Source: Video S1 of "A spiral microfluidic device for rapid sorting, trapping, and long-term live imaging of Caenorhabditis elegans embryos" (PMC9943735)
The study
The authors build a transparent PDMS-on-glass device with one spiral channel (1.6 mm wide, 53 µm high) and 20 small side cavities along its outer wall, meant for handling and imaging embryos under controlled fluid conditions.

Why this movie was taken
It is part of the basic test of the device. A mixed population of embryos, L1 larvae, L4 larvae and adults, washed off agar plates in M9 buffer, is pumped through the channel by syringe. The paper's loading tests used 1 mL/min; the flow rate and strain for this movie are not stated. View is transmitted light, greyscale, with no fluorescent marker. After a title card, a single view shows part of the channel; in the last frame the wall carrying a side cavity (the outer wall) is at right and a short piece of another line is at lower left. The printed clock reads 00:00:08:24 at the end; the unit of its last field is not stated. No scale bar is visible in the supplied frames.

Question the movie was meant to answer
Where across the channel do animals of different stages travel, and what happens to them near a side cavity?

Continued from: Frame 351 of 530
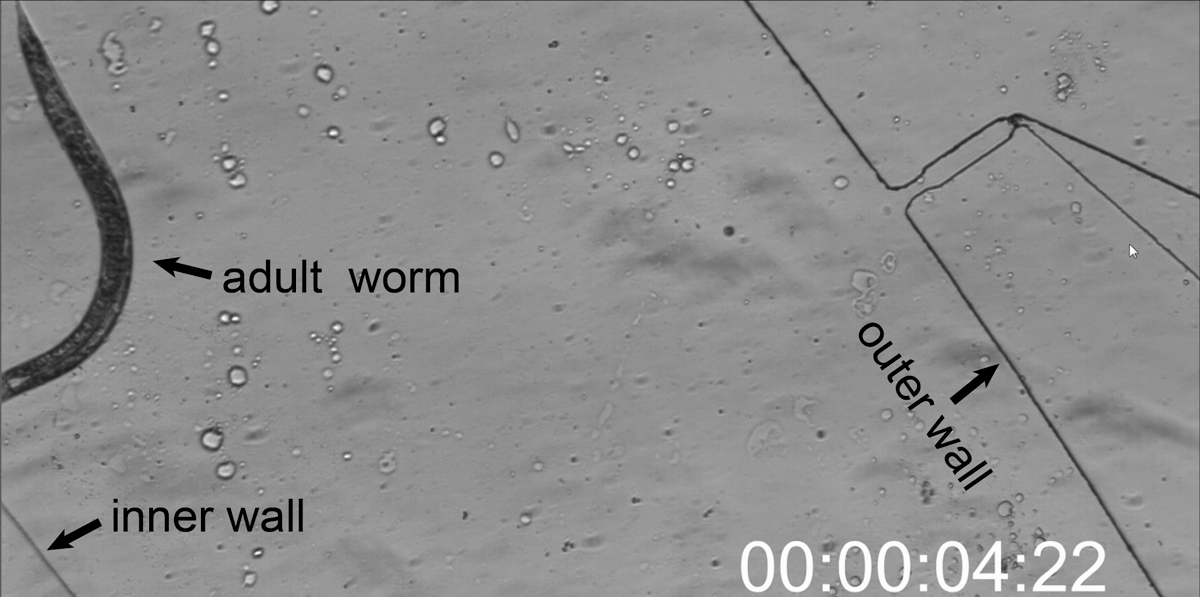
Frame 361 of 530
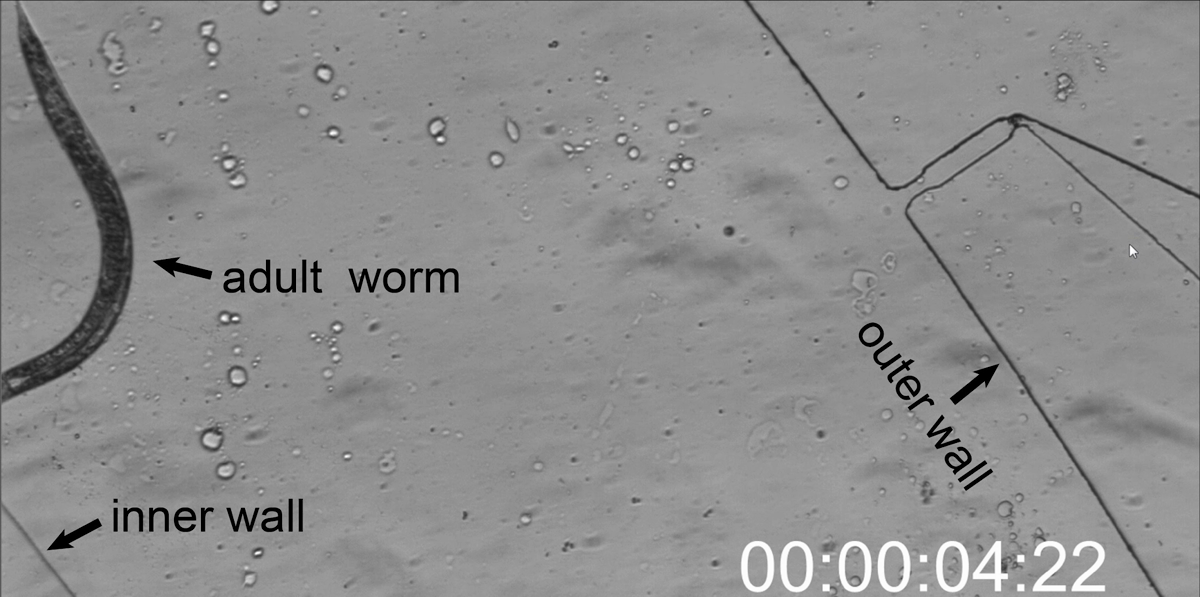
The adult has not moved, and neither has anything else, because the clock stays at 4:22. This is a paused image, so the unchanging bend does not show a worm lodged, paralysed or gripping a wall.

The held pose does show why one lane number describes a worm poorly. If the channel is 1.6 mm wide here, this adult reaches from about 7% of the way across, where its front leaves view, to about 32% at the tail, with the bend between. Its body therefore samples a strip roughly 0.4 mm wide, and different regions can meet different drag. A compact embryo, about 50 µm long, would sample far less of the channel.

One correction to the earlier notes: the oval just outside the cavity mouth is only about 25 µm long on this scale, half an embryo's length, so it is probably debris or a droplet. Nothing has entered the cavity.

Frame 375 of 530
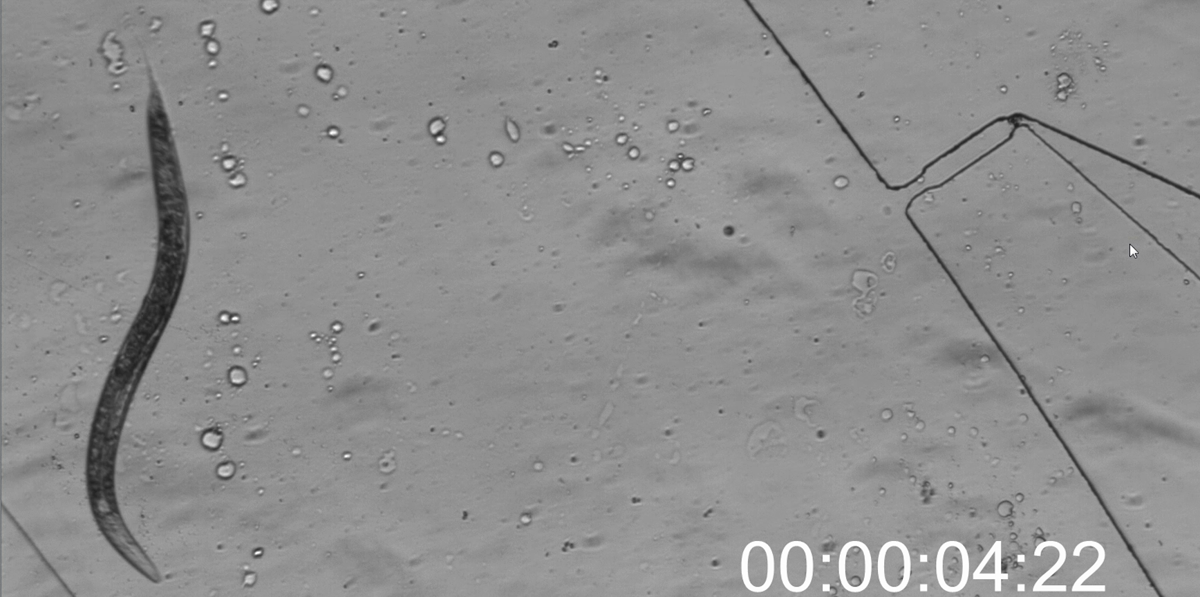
The adult is travelling on with its head leading, and its deep bend has opened into a shallow S. Its whole body is now in view, about 1 mm long if the channel is 1.6 mm wide here, from the blunt, pale head to the fine tail. Compared with its pose at 4:23, just before the pause, the front has moved roughly 0.25 mm nearly parallel to the wall, whereas the tail tip has advanced about 0.18 mm and swung about 0.15 mm outward. Faster mid-channel flow alone would not explain this, because the tail, farther from the wall, advanced less. Elastic recoil, muscle bending or uneven rubbing against roof and floor probably contributed.

The printed clock still reads 4:22 although this pose is later than the one already shown at 4:23, so the clock has slipped at the pause and speed across it cannot be calculated. The adult's body now spans about 9–40% of the channel width, and its tail, like the L4's, has left the inner third. The cavity remains unvisited.

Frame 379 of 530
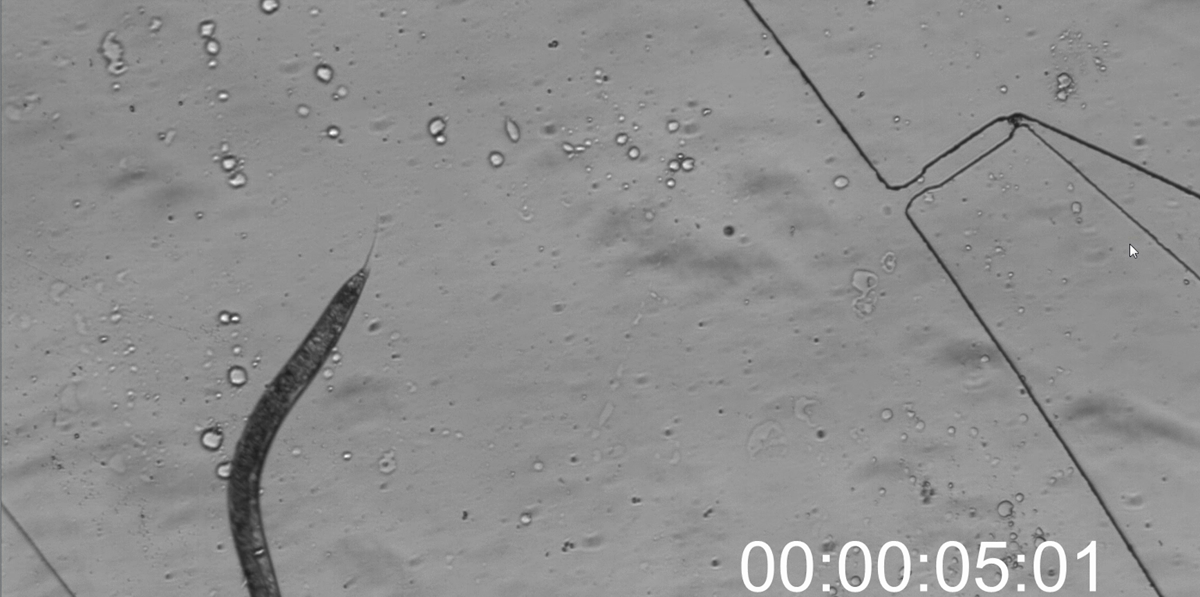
The adult is drifting obliquely toward mid-channel as M9 carries it downstream, and its tail now reaches about halfway across. With the clock advancing from 4:22 to 5:01, about 0.16 s, the tail base travels roughly 0.5 mm along the channel, or about 3 mm/s. That lies within the L4's range and above the speed of the specks just before the adult arrived. Because the flow has already slowed, reversed and restarted, such differences probably report the pumping at that moment; they do not show that this thick body is held back by roof and floor.

The body is not simply towed. Its main bend moves rearward along the body by about 0.3 mm while the rear bend runs out into the tail, turning the S into a single broad curve. A head-to-tail wave like this is what body-wall muscles produce in forward swimming, so the worm is probably alive and bending actively, although uneven drag could imitate it.

The head has already left view, and the adult remains far from the cavity.

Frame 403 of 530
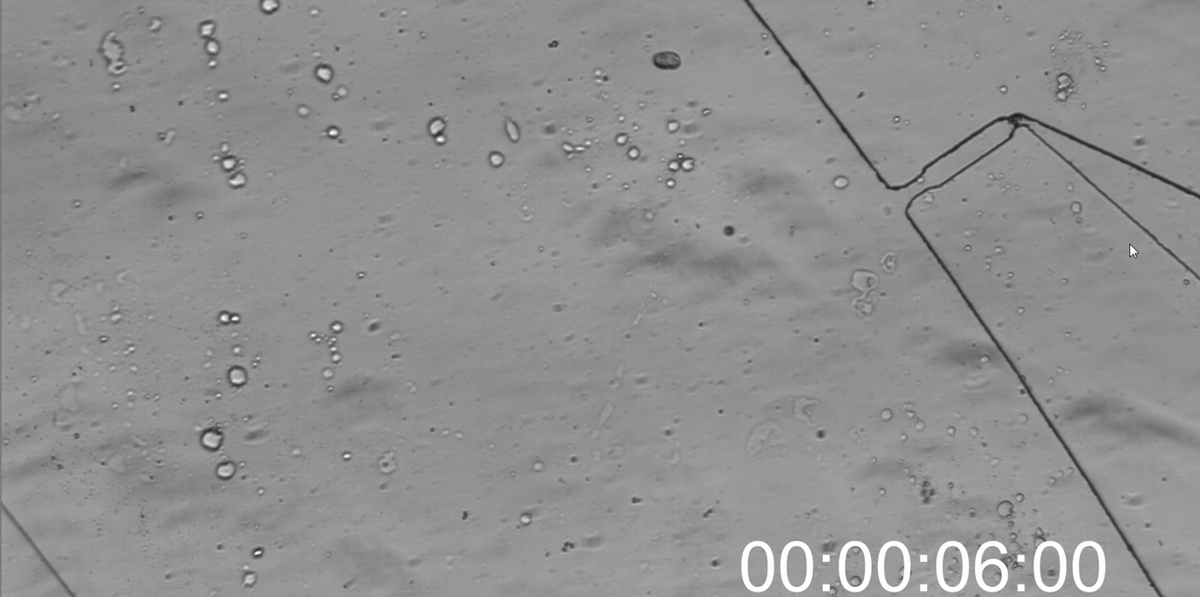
The first clear embryo has arrived, far across the channel from where the worms entered. It comes into view at 5:23, and by 6:00 its dark oval measures about 50 by 30 µm if the channel is 1.6 mm wide here, as expected for a *C. elegans* egg in its shell. It lies about 88% of the way across, 0.2 mm from the outer wall and 0.4 mm upstream of the cavity mouth. It cannot propel itself, so M9 is carrying it: in its two visible steps it advances about 60–85 µm per count, or 1.5–2 mm/s. It also turns slightly and edges outward, about as obliquely as the speck did earlier. One embryo fits an outer-wall path but could also reflect where it entered.

The adult left earlier, gone by 5:08. By 5:05 its tail had swung from mid-channel back to about a third of the way across, reversing the rear bend. That strengthens the case for active swimming, though drag could contribute. The cavity remains empty.

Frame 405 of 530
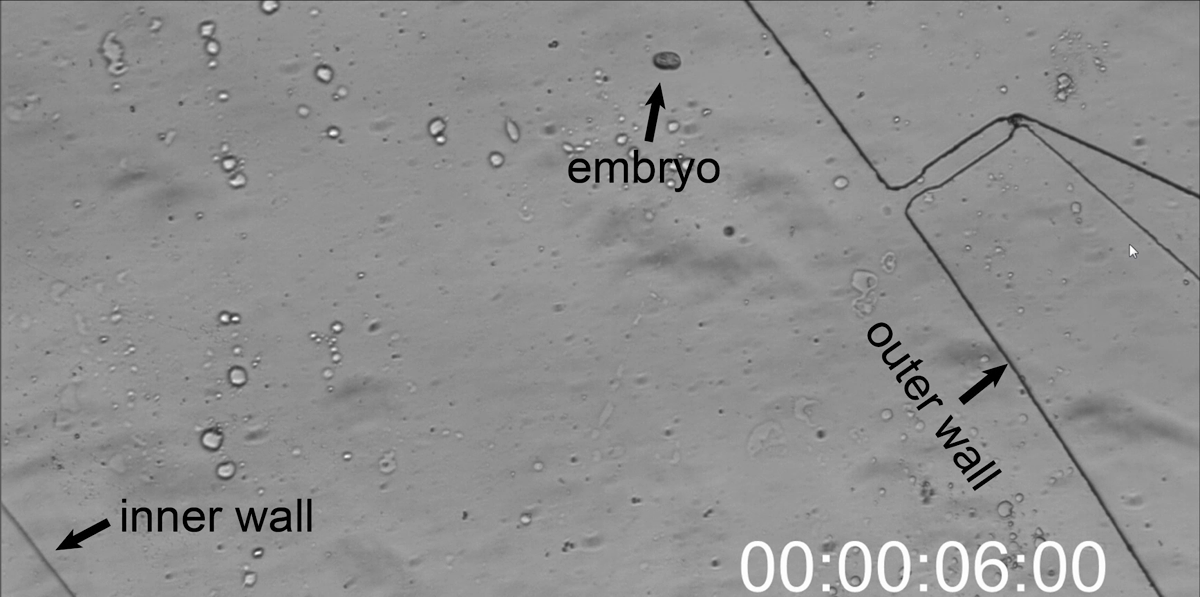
The embryo has not moved, because the clock stays at 6:00 and the image is paused. Its stillness therefore does not mean it has stuck to a surface or been captured. The authors now label it an embryo, which agrees with the identification from its size and shape and its sudden arrival.

The held pose shows what capture would require. If the channel is 1.6 mm wide here, the embryo lies about 0.2 mm, or nearly four of its own lengths, from the outer wall, so it is not sliding along that wall. To reach the cavity mouth it would have to shift that far outward within the next 0.4 mm of travel. Without muscles in contact with the water, it depends on flow drawn toward the mouth or on sideways migration.

Its long axis lies at roughly 50° to the wall. A stiff ellipsoid often tumbles in sheared flow, but one pose cannot show rotation. The cavity remains empty.

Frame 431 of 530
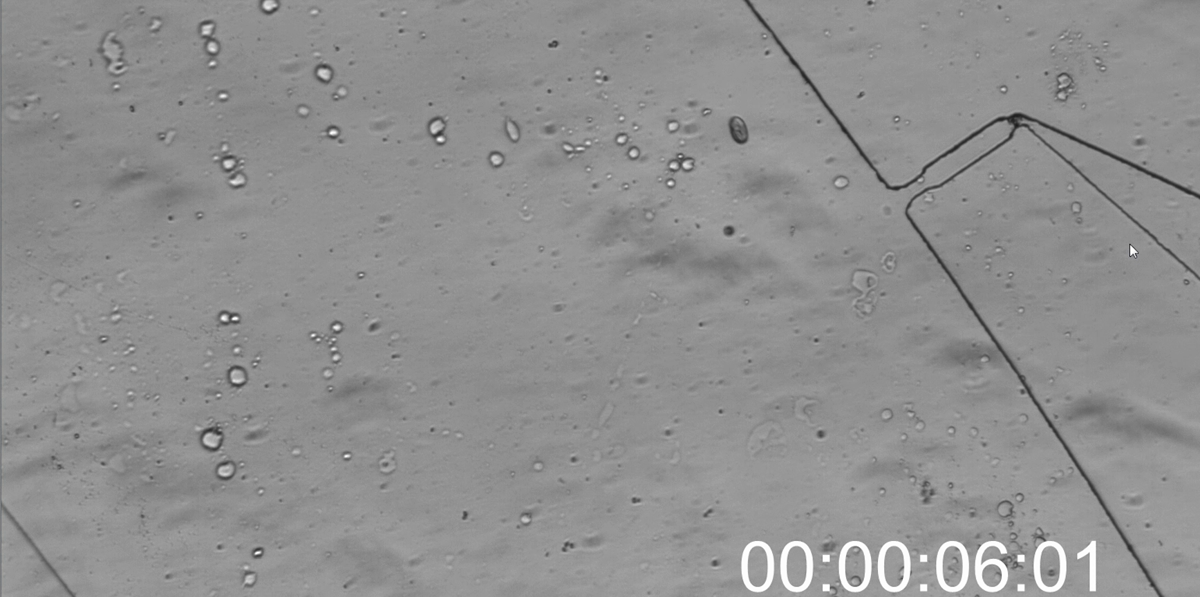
M9 is carrying the embryo toward the cavity mouth while it turns in the stream. After the hold, two image steps take it about 0.18 mm downstream if the channel is 1.6 mm wide here; the first is already visible while the clock still prints 6:00. If each step is one count (0.04 s), that is about 2.2 mm/s, close to its speed before the pause, and confirms it is suspended, not stuck.

The embryo also shifts about 30 µm outward, leaving it some 0.15 mm from the wall and 0.27 mm upstream of the mouth. The speck that crossed mid-channel earlier drifted outward nearly as obliquely, so this much drift may belong to the stream and need not reflect the embryo's size or stiffness. Continuing along that line, it would pass about 0.1 mm from the opening. Capture would therefore need a stronger outward pull, such as fluid leaving through the cavity.

Its long axis, previously at about 50° to the wall, swings by roughly a right angle in the first step and then comes within about 20° of the wall in the second. An embryo in a rigid shell cannot steer, so shear, probably mostly between roof and floor, is tumbling it. The cavity is still empty.

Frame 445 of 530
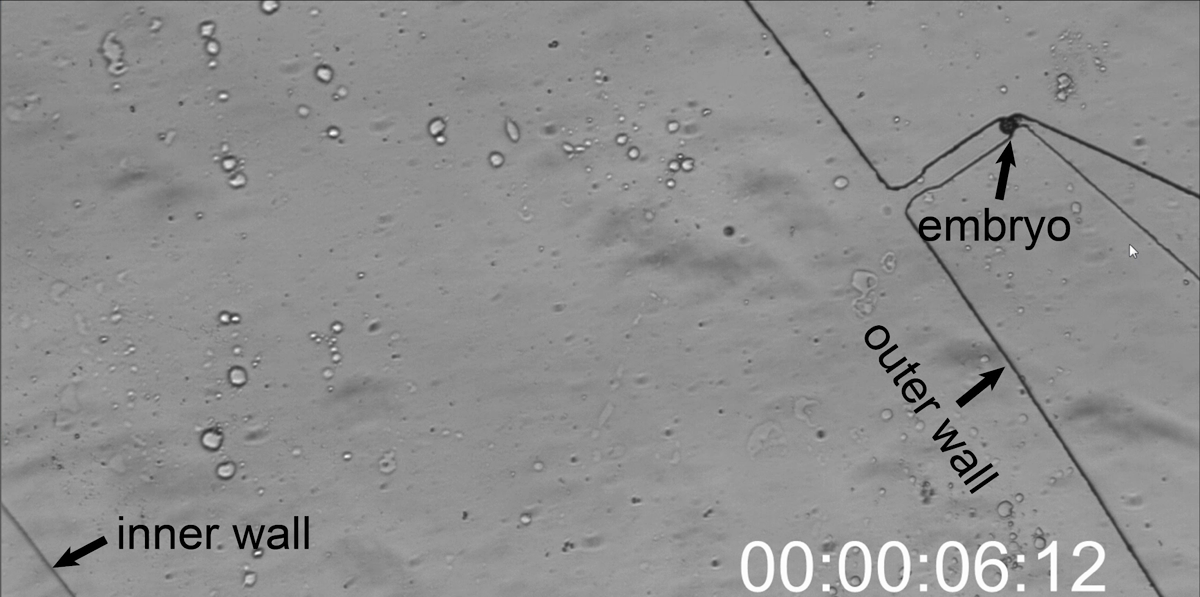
The embryo has left the main stream and lodged at the inner end of the side cavity, although its passage through the mouth is not shown. From 6:01 to 6:03 it keeps moving at about 2 mm/s, if the channel is 1.6 mm wide here, while its outward shift grows from about 17 to 32 µm per count, bringing it to 0.1 mm from the wall, still upstream of the mouth. The next image already has an embryo, presumably this one, nearly 0.4 mm further on at the cavity's far end.

That image prints 6:03 again, the same slip seen at the pauses, so the film has probably been joined here and some time may be missing. The entry speed cannot be given.

An embryo cannot swim, and simple coasting or diffusion would not carry it deep into a dead end. Fluid is therefore probably draining through the cavity, and the outward drift that steepens toward the mouth supports this. The walls pinch together there, so the stiff eggshell probably jams where liquid can still leak past.

The embryo stays put through 6:12, about 0.36 s, before the image pauses. Its darker, rounder outline suggests it is standing partly on end. Lasting retention under flow is not yet tested.

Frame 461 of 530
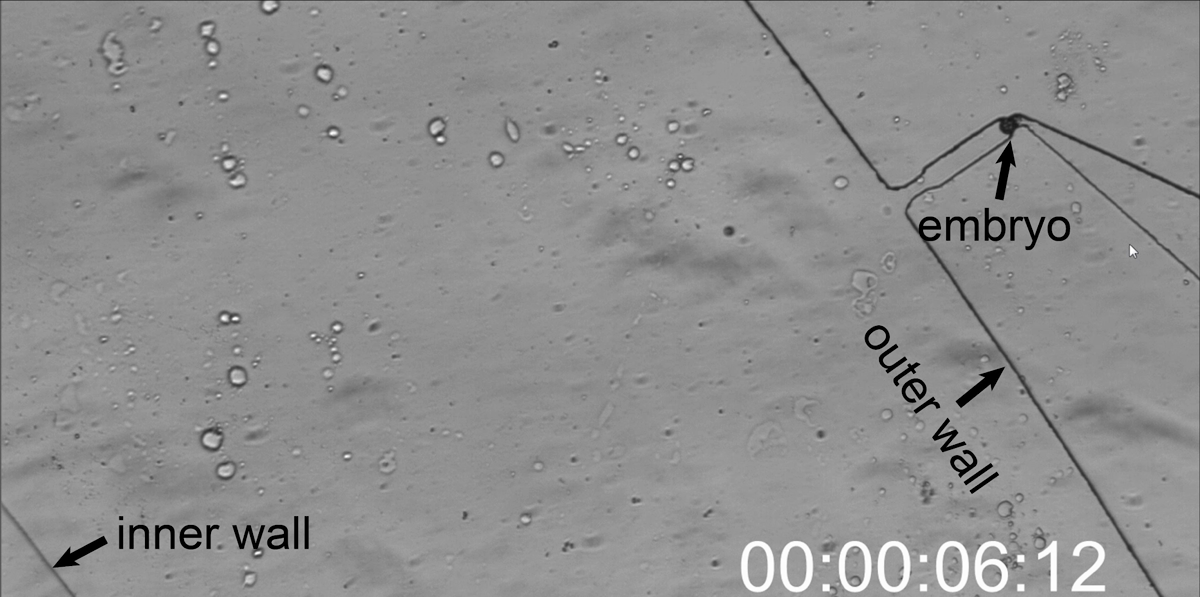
The embryo has not changed position, because the clock is held at 6:12 and the image is paused. Its stillness adds nothing to the 0.36 s of retention already seen and does not test how firmly it is held.

The held pose does suggest how a passive egg could be trapped. The embryo's outline is round and about 30 µm across, if the channel is 1.6 mm wide here. That matches the short axis of a *C. elegans* egg, so its 50 µm long axis is probably tilted toward the roof, which 53 µm of height would just allow.

The cavity's walls pinch together at the embryo and then spread apart beyond it, so this looks like a neck opening into a further passage, not a dead end. That supports drainage as the force that drew the embryo in. If so, the lodged embryo probably obstructs that flow, weakening the pull on later embryos. The authors' companion trapping movie agrees: a free embryo drifts past a cavity that is already occupied and does not enter.

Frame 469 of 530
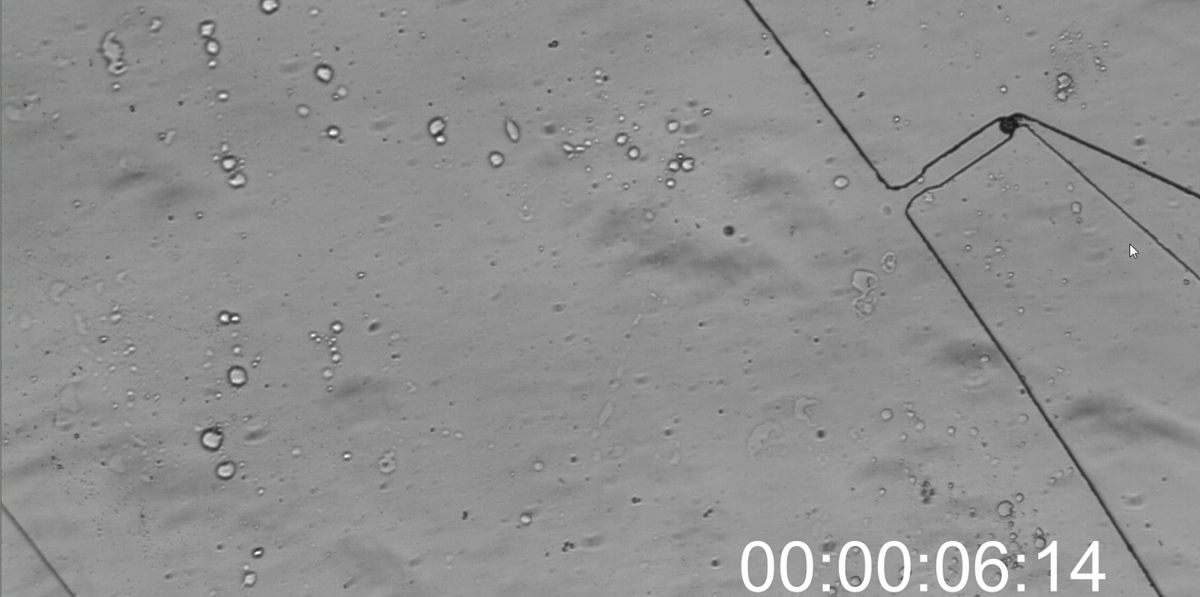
The embryo remains seated in the neck of the side cavity now that live recording has resumed. From 6:12 to 6:14 it neither slips through the constriction nor washes back toward the channel, and its round, dark outline is unchanged, so it has probably not rolled over either. Retention now totals about 0.44 s since it was first seen there at 6:03. In the stream the embryo covered about 0.07–0.1 mm per count; two counts without visible movement therefore fit a stiff eggshell wedged against the walls, with any remaining drainage pressing it into the neck.

However, no worm, second embryo or other clear drifting tracer is in view to show that M9 is still flowing, and a stopped stream would leave the embryo just as still. The stronger test will be whether it holds while another animal is carried past.

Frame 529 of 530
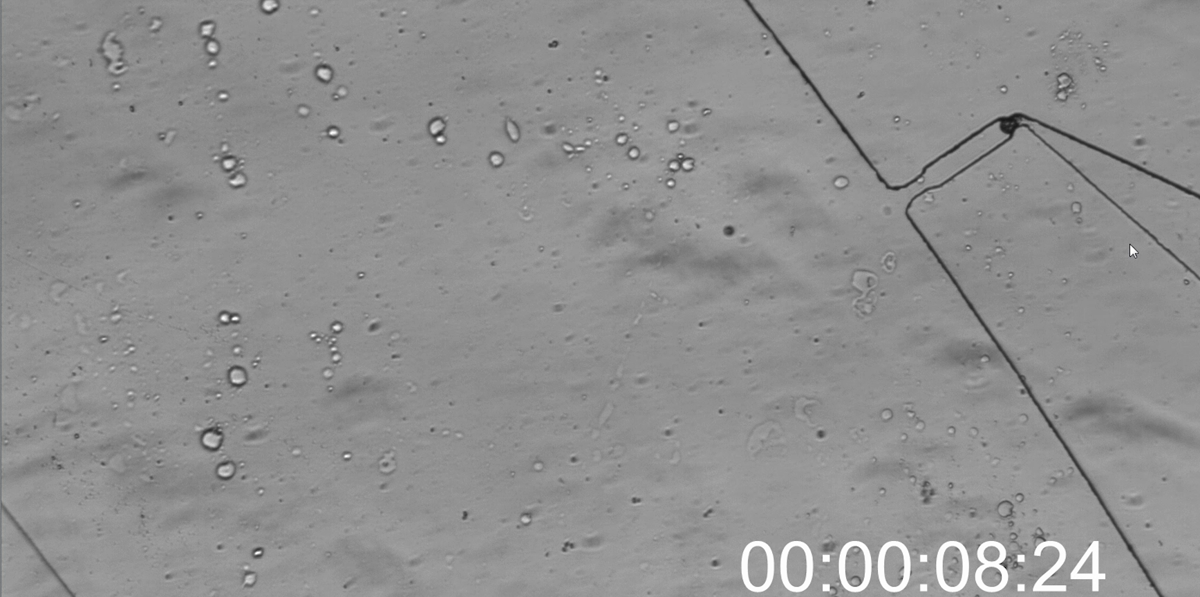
The embryo stays wedged in the neck of the side cavity to the end of the movie, and M9 is flowing past while it does. From 6:14 to 8:24 it shows no slip, roll or return to the channel, bringing retention to about 2.8 s. From 7:23 suspended specks stream downstream at about 2.5–2.9 mm/s, if the channel is 1.6 mm wide here.

Between 8:08 and 8:18 a long, nearly transparent worm-shaped body follows at similar speed. It spans roughly 15–40% of the way across, over 0.5 mm from the cavity. About 0.5 mm long, it is too big for an L1. It is far fainter than the L4 and adult and keeps almost the same gentle curve throughout, so it is probably a shed cuticle or an empty carcass, though a pale, still larva is possible. *C. elegans* sheds its old cuticle at the end of each larval stage [PMC4237402].

The embryo therefore holds while the stream runs and another body passes, although nothing jostles it. That fits a stiff eggshell bearing on the pinched walls, perhaps pressed there by leftover drainage. It says nothing about viability: early cell cycles take many minutes.

Overall, one L4 and one adult travelled mainly through the inner half, while one embryo travelled near the outer wall and was captured. Three identified animals, with no L1 recognised and unknown entry positions, cannot establish sorting.

